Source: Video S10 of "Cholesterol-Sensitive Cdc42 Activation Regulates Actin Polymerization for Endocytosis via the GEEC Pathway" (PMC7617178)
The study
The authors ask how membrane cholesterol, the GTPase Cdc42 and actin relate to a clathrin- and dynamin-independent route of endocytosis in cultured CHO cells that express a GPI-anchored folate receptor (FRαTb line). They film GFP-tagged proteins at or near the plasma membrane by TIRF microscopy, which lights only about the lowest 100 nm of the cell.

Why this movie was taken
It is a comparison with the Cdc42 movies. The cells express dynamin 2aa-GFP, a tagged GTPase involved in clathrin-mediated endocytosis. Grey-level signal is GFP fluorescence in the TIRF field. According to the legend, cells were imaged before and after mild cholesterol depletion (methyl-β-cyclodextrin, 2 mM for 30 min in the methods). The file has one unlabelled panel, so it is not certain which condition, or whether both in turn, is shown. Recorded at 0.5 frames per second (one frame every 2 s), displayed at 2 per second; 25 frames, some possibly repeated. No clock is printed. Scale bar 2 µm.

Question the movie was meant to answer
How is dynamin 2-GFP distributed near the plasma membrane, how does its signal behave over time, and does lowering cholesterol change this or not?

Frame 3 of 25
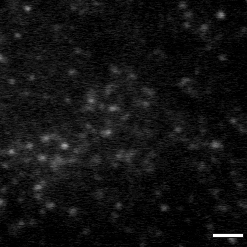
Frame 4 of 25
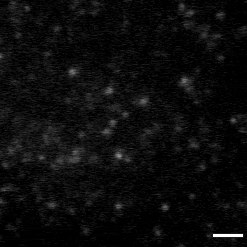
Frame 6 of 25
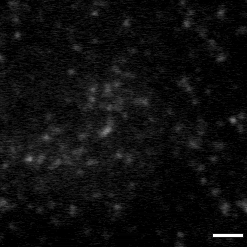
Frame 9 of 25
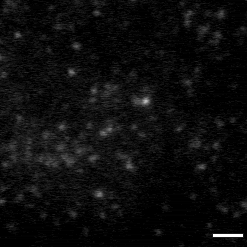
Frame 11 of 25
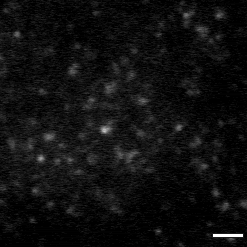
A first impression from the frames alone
Dynamin hotspots keep sub-micrometre positions across cholesterol depletion. Frames: sites used before the title card carry dynamin again after it. Examples are the site right of centre (frames 7-12, then 15-18), the upper-left site (frames 4, 9, 11, 12, then 15) and the left-hand site, faint in frames 6 and 10-12 and dominant from frame 15. The earlier analysis gave about 59% of mean positions within 0.2 µm, against 4% by chance. Known: a single coated pit usually lasts tens of seconds to a couple of minutes. Inference: if the gap really includes a 30 min treatment, the positions outlast any single pit, so something holds them in place, such as plaques, adhesion-linked clathrin or a cortical scaffold that resists mild cholesterol loss. The background only asks whether dynamin dynamics change, not whether the site map is remembered.

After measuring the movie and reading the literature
Dynamin spots keep their places across the cut
In the one cell filmed, 45 of the 70 strongest dynamin spots lie within 0.2 µm of a spot seen after the "cholesterol depletion" title card, but because the time gap is not given and there is no untreated cell, this cannot be told apart from ordinary short-term persistence of long-lived coated structures.

What cannot be tested comes first: the length of the gap behind the "+ MbCD" card, a mock-treated cell, a clathrin or adhesion marker, and a second dynamin cell are all missing. The result is one cell and one card.

Dynamin 2 gathers at clathrin-coated structures, and a single pit usually lasts tens of seconds to a couple of minutes (established knowledge). If the same places carried dynamin before and after 30 minutes of cholesterol removal, something longer-lived than a pit would have to mark them.

The positional overlap is real. After a shift of about one pixel, the average maps of the ten earlier and eleven later frames correlate at 0.72, while displaced maps reach at most 0.15. Of the 70 strongest spots, 45 match within 0.2 µm, against 3-6% by local shifts. The pattern moves with drift and is absent from four other movies, so it is not a camera pattern. Three of five named sites clearly carry over, one is modest and one mostly fades.

What this means hangs on the missing clock. Strong sites are lit in 78% of frames, so the overlap is mostly persistence; only 5 of 70 sites are seen to go dark before the card, too few to test re-use. A decay fit puts the gap at about 22 s, interval 11-67 s, with an estimator that recovered known gaps in one block and overestimated in the other. Several measurements go against a short gap. An unlimited gap fits only 9% worse. The first and second pre-card halves match the first post-card segment equally, 40 of 70. Frames 12 and 15 match less than frames 3 and 12 (34 vs 38%). Two simpler contrasts include zero and a third has the wrong sign. Against long memory, the overlap drops to 30 of 70 by the last segment. I cannot choose.

Other movies do not decide: actin, Rac1 and Cdc42 lose register across their cards, PH-GFP keeps it. The paper reports unchanged dynamin dynamics and about 20 s residence, with a matching histogram, but compares no positions; its before/after images show no evident spot match by eye.

Coated structures hosting several scission events with continuing dynamin flicker are known, as are plaques that carry dynamin 2. The most economical reading is that known behaviour. That the site map outlasts mild cholesterol depletion was not found in print, and it is neither shown nor excluded here.

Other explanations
1. True site memory across about 30 min of depletion (plaques, adhesion-linked lattices, cortical scaffold), about 0.3. For: legend and text say before/after; Methods give 2 mM for 30 min; fitted plateau about 0.62; little decay on the pre side. Against: gap unstated; best-fit gap 22 s; the plateau is measured over about 20 s blocks only; overlap falls to 30 of 70 by the last segment; actin, Rac1 and Cdc42 lose register; Fig S3C shows no evident spot match by eye (single frames, not measured).
2. Blocks separated by seconds to a couple of minutes (one recording, or an early time after adding drug): part of the best explanation, about 0.4. Evidence for and against is given there; it cannot be proved and is not an accusation of error.
3. Fixed debris, autofluorescence or camera pattern, about 0.05. Against: spots vary several-fold, the map drifts, no shared pattern with other movies. No GFP-negative cell exists, so a few constant sites may still be debris.
4. Chance overlap from uneven density, about 0.03. Against: local-shift null 3-6%, band-pass filtering.
Rest: intermediate gaps and mixtures.

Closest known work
Nearest: PMC3323523 (opened by passages; 3T3 cells): one coated structure can host one to three scission events, and dynamin keeps flickering at structures that persist. Same: repeated dynamin signal at a fixed place over tens of seconds. Differs: no cholesterol depletion, no before/after site map. Left as new: only the unproven claim that positions outlast mild cholesterol depletion.
PMC5511353 (opened by passages; HeLa): dynamin 2 at pits and plaques; plaques as hubs where pits form. Differs: no mild cholesterol loss.
PMC10225744 (opened by passages; U2OS): long-lived flat lattices, marked by AP2. Differs: adhesion question.
PMC2409078 (opened by passages; PC12): some dynamin spots show multiple flashes; not followed.
PMC6148028, PMC8850434, PMC9576739: not opened, abstracts only.
No paper found compares dynamin positions before and after mild depletion; the search matches only titles and abstracts, and known clathrin-hotspot papers I looked for were not returned.

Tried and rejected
Duplicate frames: none. Camera pattern: rejected. Chance density: rejected. Dating the gap: best fit 22 s, but four checks lean against or include zero, so undecided. Using the stage jump as a clock: dropped, drift speed differs between blocks. Continuous fading of overlap through the whole movie: withdrawn, the fall is seen only after the card. Empty-then-reused sites: 5 of 70, too few. PH-GFP as a clean control: dropped, it keeps register, and its brightness steps after frame 19 (42.3 to 36.8) and not at the card, which I have not explained. An earlier draft quoted the main movie's brightness at the card as 17.1 to 17.6; the right values are 16.8 to 17.1.

